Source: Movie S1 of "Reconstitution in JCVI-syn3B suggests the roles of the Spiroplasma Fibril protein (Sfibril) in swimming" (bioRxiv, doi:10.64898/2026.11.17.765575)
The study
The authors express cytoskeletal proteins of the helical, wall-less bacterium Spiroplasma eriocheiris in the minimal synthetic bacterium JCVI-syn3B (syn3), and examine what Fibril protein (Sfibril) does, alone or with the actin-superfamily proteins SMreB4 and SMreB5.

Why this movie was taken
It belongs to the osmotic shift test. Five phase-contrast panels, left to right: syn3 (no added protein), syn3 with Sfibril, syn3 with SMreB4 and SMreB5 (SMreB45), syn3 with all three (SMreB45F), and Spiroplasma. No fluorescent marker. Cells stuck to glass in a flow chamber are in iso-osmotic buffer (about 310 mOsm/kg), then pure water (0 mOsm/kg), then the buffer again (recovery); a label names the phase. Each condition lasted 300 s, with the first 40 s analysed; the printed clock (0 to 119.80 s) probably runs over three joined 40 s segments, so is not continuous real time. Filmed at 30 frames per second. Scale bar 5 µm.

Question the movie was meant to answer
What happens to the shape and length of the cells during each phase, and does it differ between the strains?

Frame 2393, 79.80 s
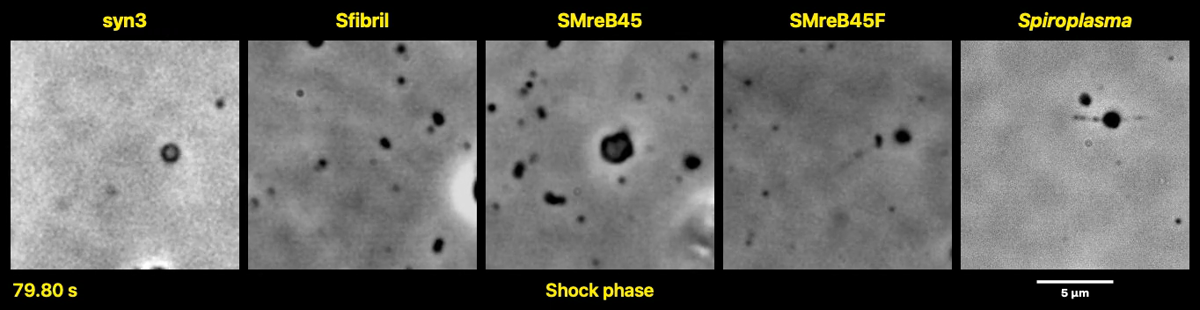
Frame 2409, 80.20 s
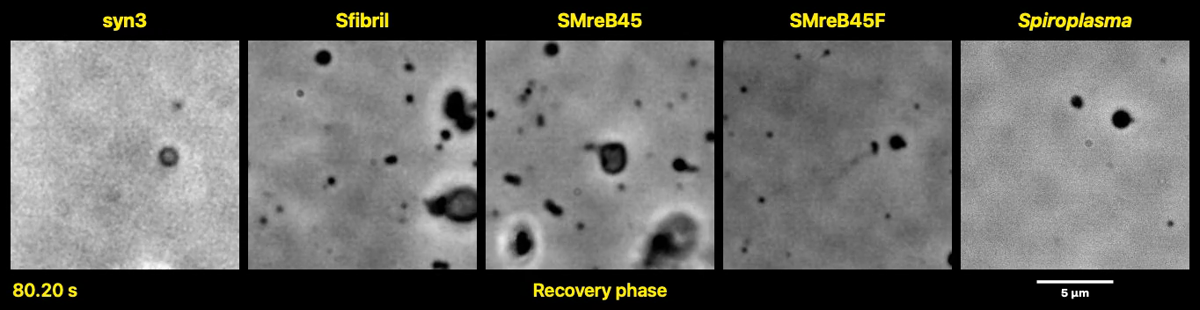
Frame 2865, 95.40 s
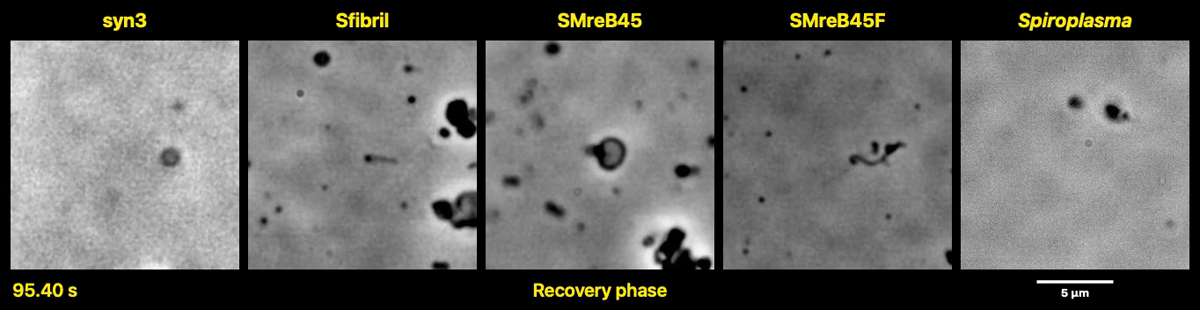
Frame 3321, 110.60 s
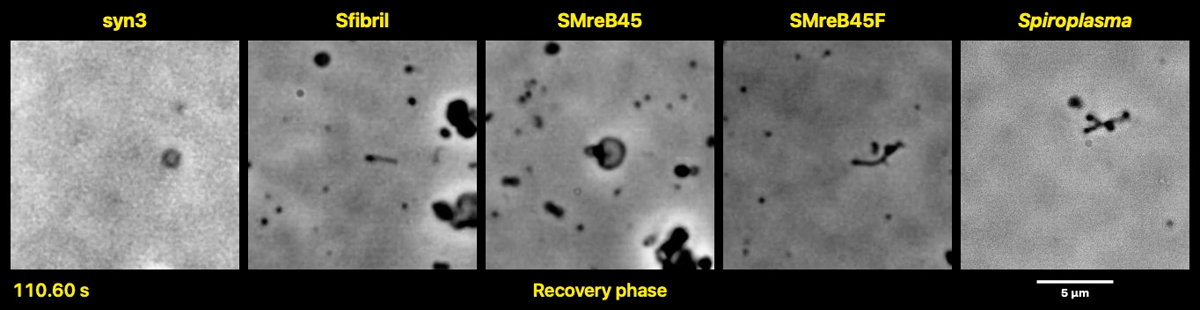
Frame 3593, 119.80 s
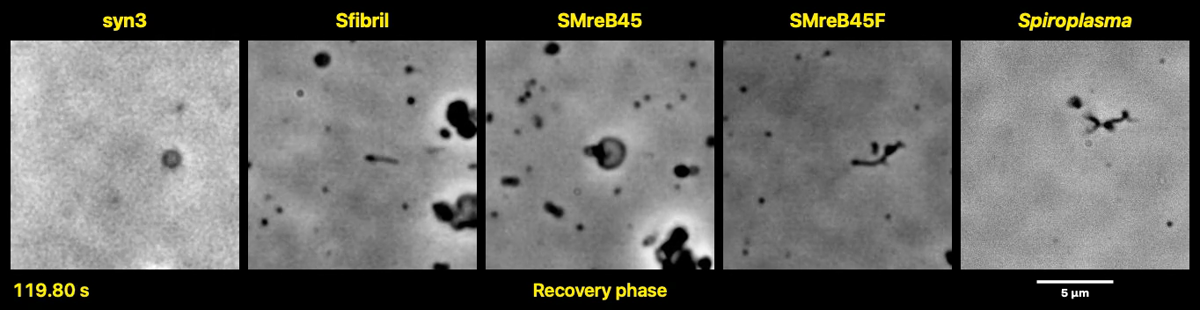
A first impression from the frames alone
Both Fibril-carrying syn3 cells overshoot in length and then settle near their starting length. Seen: Sfibril goes from a compact oval to a faint rod over 3 µm by about 87-88 s, then shortens to a little over 2 µm (start about 1.9). SMreB45F draws out to about 5 µm with a hairpin, then shortens to about 3.8 µm (start about 4). Both then hold. Inference: two cells of different size ending close to their own starting lengths hints at a set point stored in a Fibril scaffold. The transient excess could be membrane tethers drawn by incoming flow that later retract. Sfibril's dark head on a thin tail looks like a flow-drawn tether, so final length alone does not prove shape memory. Overshoot is not discussed in the background.

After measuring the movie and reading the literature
Recovering cells grow too long, then shorten
When buffer replaces pure water, 3 of the 9 Fibril-carrying synthetic cells examined shot out a thin thread to about twice their starting length and then shortened within seconds, but the length they settled at was not reliably their original one, and whether Fibril causes this was not tested.

Two things needed for a causal claim could not be tested: cell volume, because the threads are thinner than the microscope resolves, and Fibril dependence, because no intact elongated Fibril-free cell survived as a control (the syn3 cell is a ghost).

What is seen is real. After buffer replaces water, the Sfibril cell, about 1.7 µm before shock, becomes a faint rod of 3.2-3.5 µm and settles at 2.35 µm. The cell with all three proteins sends out a thread that folds back on itself; traced along the fold it reaches 7.4-7.7 µm, from a baseline of 3.2-4.2, and ends at 4.1. Static spots beside it stay equally sharp. Movie S2 adds one clear case among seven further SMreB45F cells, measured with scatter. The count is therefore 3 of 9 Fibril-carrying synthetic cells, a minority. None of the eight Spiroplasma cells exceeds its starting length, although two peak and then clearly shorten.

A length set point stored in Fibril is not supported. The Sfibril cell ends a third too long, one SMreB45F cell ends about twice its start without retracting, and the two shortening Spiroplasma cells, with native Fibril, end at about half to 0.6 of their start. Only the SMreB45F focal cell fits.

Flow-drawn tethers remain a serious rival for the straight threads, which lie along the axis of drifting streaks. They fit the hairpin poorly, since its tip moves back towards the body while the thread is still lengthening. Flow direction could not be measured.

The account I favour, at about even odds, is osmotic: water leaves quickly, membrane area stays, surplus membrane is drawn into a thin tube, and the tube thickens and shortens as volume partly returns or membrane is taken up. A twofold overshoot at fixed area needs about a twofold volume change, as modelled for vesicles. Stubs on two Fibril-free cells also turn from thin to bead-like, but barely shorten. Against it, total darkness is up to about 20% higher near peak length rather than constant, and most cells do not overshoot.

The paper reports recovered length (Fig. 3B medians 0.86 and 0.92 with Fibril, 0.29 and 0.33 without) from end points; its averaged curve of 12 cells shows no overshoot. Fig. S3 was unavailable. Volume and membrane-area transients are known in vesicles; what is left as new is the extension and retraction in these few cells. Per-cell traces, membrane and volume dyes, and stopped flow would decide.

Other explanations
(1) Flow-drawn tethers that spring back, about 25%. For: Sfibril and S2 c0r0 extend straight along the horizontal axis of passing streaks, with one dark and one faint end; streaks persist. Against: the SMreB45F tip turns back towards the body while the thread is still lengthening, unlike a free tip under a steady pull; arms in S2 c3r2 and c3r1 point up and down with matching end clocks, weak if they are separate recordings. Untested: flow direction and speed.
(2) Length set point stored in Fibril, about 7%. For: SMreB45F focal cell ends at its start; strain means recover (Fig. 3B). Against: Sfibril ends 1.3-1.4x; c1r2 about 2x (noisy, low-threshold measurement); Spiroplasma with native Fibril ends at 0.5-0.6 of start in the two clear cases (5.3 to 2.6, 5.4 to 3.3 µm), and its median is 0.67 in the paper.
(3) Re-forming cytoskeletal filaments push or bend the tube, about 15%. For: hairpin and active reshaping. Against MreB as sole cause: the Sfibril cell has no SMreB. No filament was imaged.
(4) Focus or tilt, about 3%: dots hold focus in SMreB45F; lengths fall and rise with changing tilt in the Sfibril baseline, but not to 3 µm.

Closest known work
Nearest opened: PMC6976812 (passages): model of vesicles after osmotic upshift, shrinkage to about 50% volume, dynamics set by permeable solutes. Same: volume transient after upshift. Differs: a model, no tubes or lengths.
PMC10859933 (opened, passages): giant vesicles in osmotic cycles store surplus membrane in buds on deflation and take some back on reinflation. Differs: lipid only, inward buds, opposite order of shocks.
PMC9663586 (opened, passages): Fibril and MreBs shape Mycoplasma capricolum; no osmotic cycle in the passages returned.
Abstract only: PMC5854468 (MreB tubulates liposomes), PMC9710875 and PMC13310577 (SMreBs in syn3).
Left as new: the per-cell extension and retraction, including a hairpin, in a few wall-less bacteria after water-to-buffer exchange. The searches found no such report, but they cover only openly licensed titles and abstracts.

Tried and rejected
Automatic segmentation of the hairpin fails where its limbs touch; traced by minimal path through waypoints instead. Faint S2 cells c0r0 and c1r2 dropped out at the usual threshold (there c0r0 shows only 1.1 to 1.2 µm); redone at a lower one, they scatter between samples (c0r0 1.3 to 2.6 near its peak, later 1.2 to 1.7 against a start of 1.15) and were judged on enlarged images. Flow direction not recoverable: drifting debris appears in single kept frames (every sixth frame kept). The syn3 focal cell is a static ring ghost, no living control. SMreB45 right cell 2.4 to 2.1 µm; larger values at frames 2407-2431 coincide with the splice and a passing shadow and are not used. The Spiroplasma c2r0 peak includes unbending as well as lengthening, though its upright arm visibly halves.

